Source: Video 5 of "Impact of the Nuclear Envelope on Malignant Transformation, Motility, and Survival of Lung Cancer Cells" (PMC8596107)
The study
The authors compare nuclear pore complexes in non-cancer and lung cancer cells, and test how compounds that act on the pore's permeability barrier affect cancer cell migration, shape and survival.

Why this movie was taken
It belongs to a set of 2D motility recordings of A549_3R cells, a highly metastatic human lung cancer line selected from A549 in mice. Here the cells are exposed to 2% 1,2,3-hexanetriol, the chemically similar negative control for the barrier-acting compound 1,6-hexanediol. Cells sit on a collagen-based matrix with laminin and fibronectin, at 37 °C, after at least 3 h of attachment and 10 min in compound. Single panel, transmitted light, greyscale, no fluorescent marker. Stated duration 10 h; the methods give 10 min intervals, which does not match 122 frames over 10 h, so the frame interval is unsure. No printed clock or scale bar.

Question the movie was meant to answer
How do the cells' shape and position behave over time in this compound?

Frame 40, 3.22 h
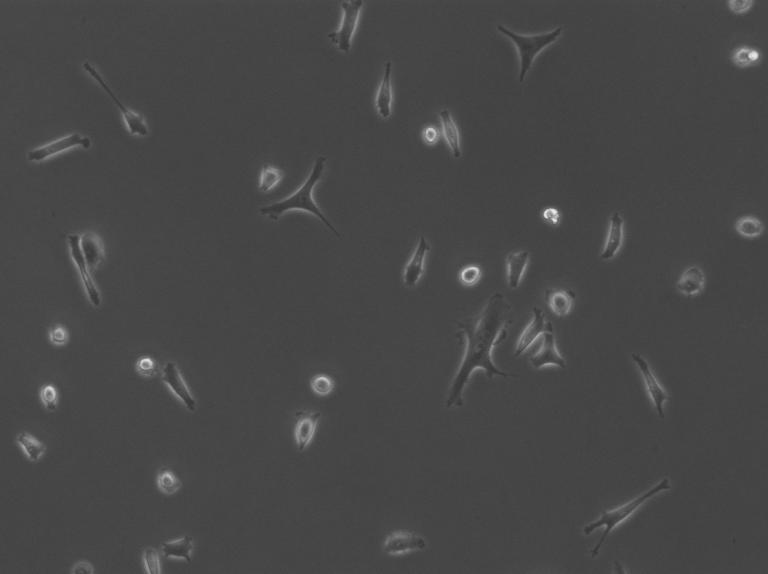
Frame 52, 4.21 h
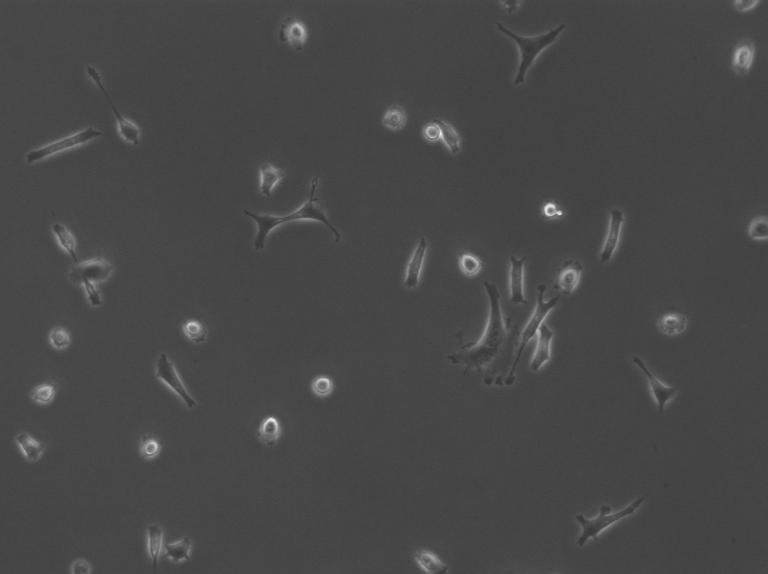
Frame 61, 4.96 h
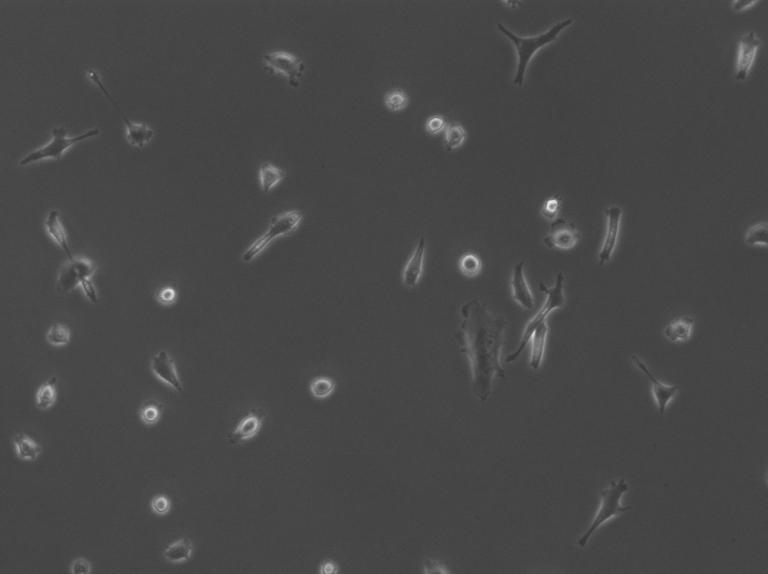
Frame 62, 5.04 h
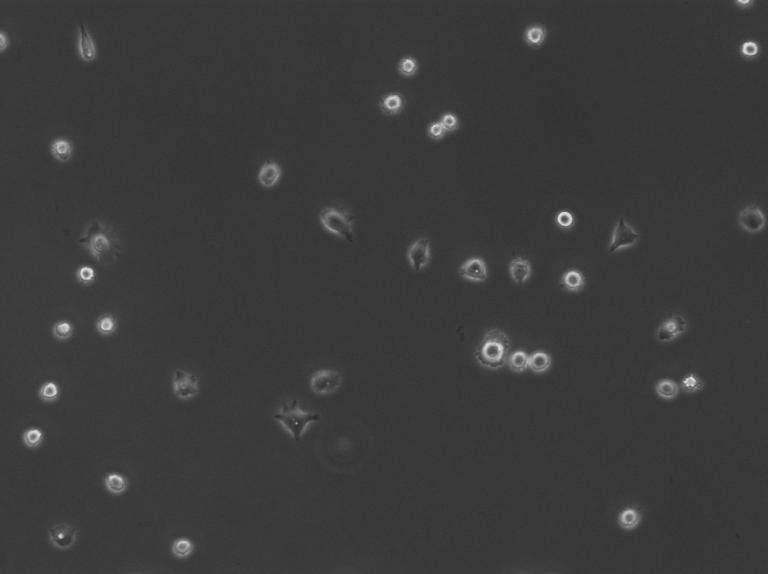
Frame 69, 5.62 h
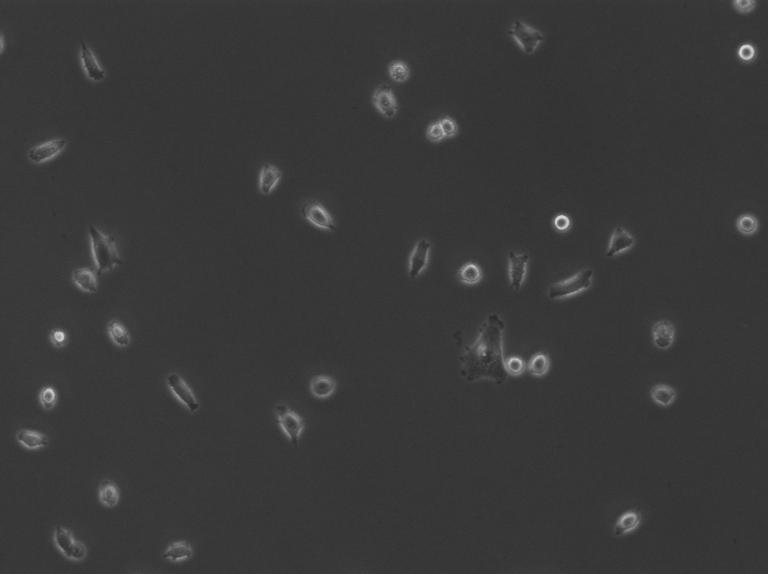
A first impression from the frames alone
The long process seems to break and leave its tip behind as a small separate piece on the matrix. Frames: at 4.79 h the process still runs from the cell body to a small widened tip. At 4.96 h (and 10.00 h) the body is rounder and stands alone, no shaft is visible, and a small ragged dark speck remains where the tip was. Earlier notes recorded that this tip crept outward while the body moved the other way, so it had its own protrusion and anchorage. Inference: the cell failed to release this end, the shaft thinned and ruptured, and an anucleate fragment (cytoplast-like, or migrasome-like residue) was shed. This was not described in the notes. A shaft too thin to resolve could still connect the two.

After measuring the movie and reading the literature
The long cell process did not visibly break
A lung cancer cell that seemed to snap its long thin process and leave the tip behind still shows, at full resolution, a faint thread from tip to body in the last recorded frame, apart from one spot too small to judge.

What could not be shown comes first: in the very last frame, a spot of two to four pixels (about 1-2 um) beside the cell body is too faint to call joined or broken. It reads -0.6; artificial three-pixel gaps read 0.0 on average and -0.6 at the tenth percentile. There is no later frame and no membrane label, so this test cannot be completed.

What was reported is a different matter: a shaft that vanished and a tip left alone on the matrix. That is not what the pixels show. In this one cell, a thin dark line runs from body to tip in five of five frames, 57 to 61. Its mean contrast in frame 61 is -4.0, against -0.4 for 33 empty tracks, the darkest of which reaches -1.0. The half nearer the body fades from -3.9 in frame 58 to -2.1 in frame 61 but keeps a centred dip in averaged cross-profiles. In frames 57-60 the weakest stretch stays stronger than nearly all artificial gaps of three pixels or more. The speck is the tip itself, now with a bright bead.

Why it was missed is inferred. Shrunk to the size of the stills, the body-side half keeps a contrast of only -1.7, measurable but hard to see. The second appearance at frames 118-122 is no second look: the file is a 61-frame film shown twice, matching the 600 s interval in Methods.

Similar tethers occur in untreated cells and with 1,4-cyclohexanediol. Of four followed closely, none broke mid-shaft: one in untreated cells let go between frames 50 and 51 and left the tip site at background level, one was still attached at the end, and two shortened into one 1,4-cyclohexanediol cell. Near that cell a dark dot appeared and stayed about ten frames, possibly a residue. With the barrier breakers the cells were round in the frames sampled, so nothing could be tested. The cause of the thinning is untested.

The paper reports migration and rounding, not rupture, in the parts read; its Figure 5 panel for 1,2,3-hexanetriol appears to show this same field. Fragmentation after failed rear detachment (PMC7842960) and breakage of retraction fibres (PMC11473597) are known, so even a true break would be familiar. The reported break is not real as described; a break starting in the last frame keeps about a one in eight chance.

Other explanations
1) A real break beside the body, beginning in frame 61 (about 12%). For: fading over frames 58-61 and a -0.6 spot that fits a 2-4 px gap. Against: the line is still straight and neither end has visibly recoiled. It would not be the loss of the shaft that was reported. 
2) The shaft is gone and the tip lies free, as reported (about 2%). Against: dark line over nearly the whole length in 5 of 5 frames. 
3) Debris already there (about 1%). Against: the tip is on the end of the shaft in the viewed frames from 36 on; frame 1 is blank at that spot (68.1-72.9), though the cell covers it in later early frames. 
4) A migrasome on an attached retraction fibre: compatible with an intact shaft, so not ranked with the others. The bead is seen in frame 55, not in 58-59, and again in 60-61, which fits a ruffling tip better than steady growth; no marker, cannot be decided.

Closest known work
PMC7842960 (passages opened), nearest: migrating endothelial cells fragment when rear detachment fails under BepC. Same process as the reader proposed; it has real fragments, whereas no visible fragmentation occurs here. 
PMC11473597 (passages opened): retraction fibres carry vesicles at tips or junctions and can break into retractosomes. Same thread-and-tip geometry; no release and no marker here. 
PMC6863396 (rear retraction; abstract only) and PMC3522597 (long tails with poor retraction; abstract only). 
Nothing is left as new.

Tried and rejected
A least-cost trace sometimes left the shaft; replaced by a constrained ridge trace with empty tracks and an 8-px erased gap, then gaps of 2-8 px, which showed that frame 61 cannot exclude a small gap. A straight-line contrast test put only 83% of the shaft in frame 61, 66% in frame 60 and 94% in 59 below the 1st percentile of empty lines, against 100% in 58; local flank depth in frame 61 fell to -0.3 near the body. These count against full continuity. A scan for new small static specks was not validated on a known fragment, so it carries no weight. In S3 a dot appears at about (314, 383) around frames 30-31 as a process retracts, is absent there in frames 1-8, persists to about frame 40 and is then covered by cells: possible residue or drifting debris, not decided.

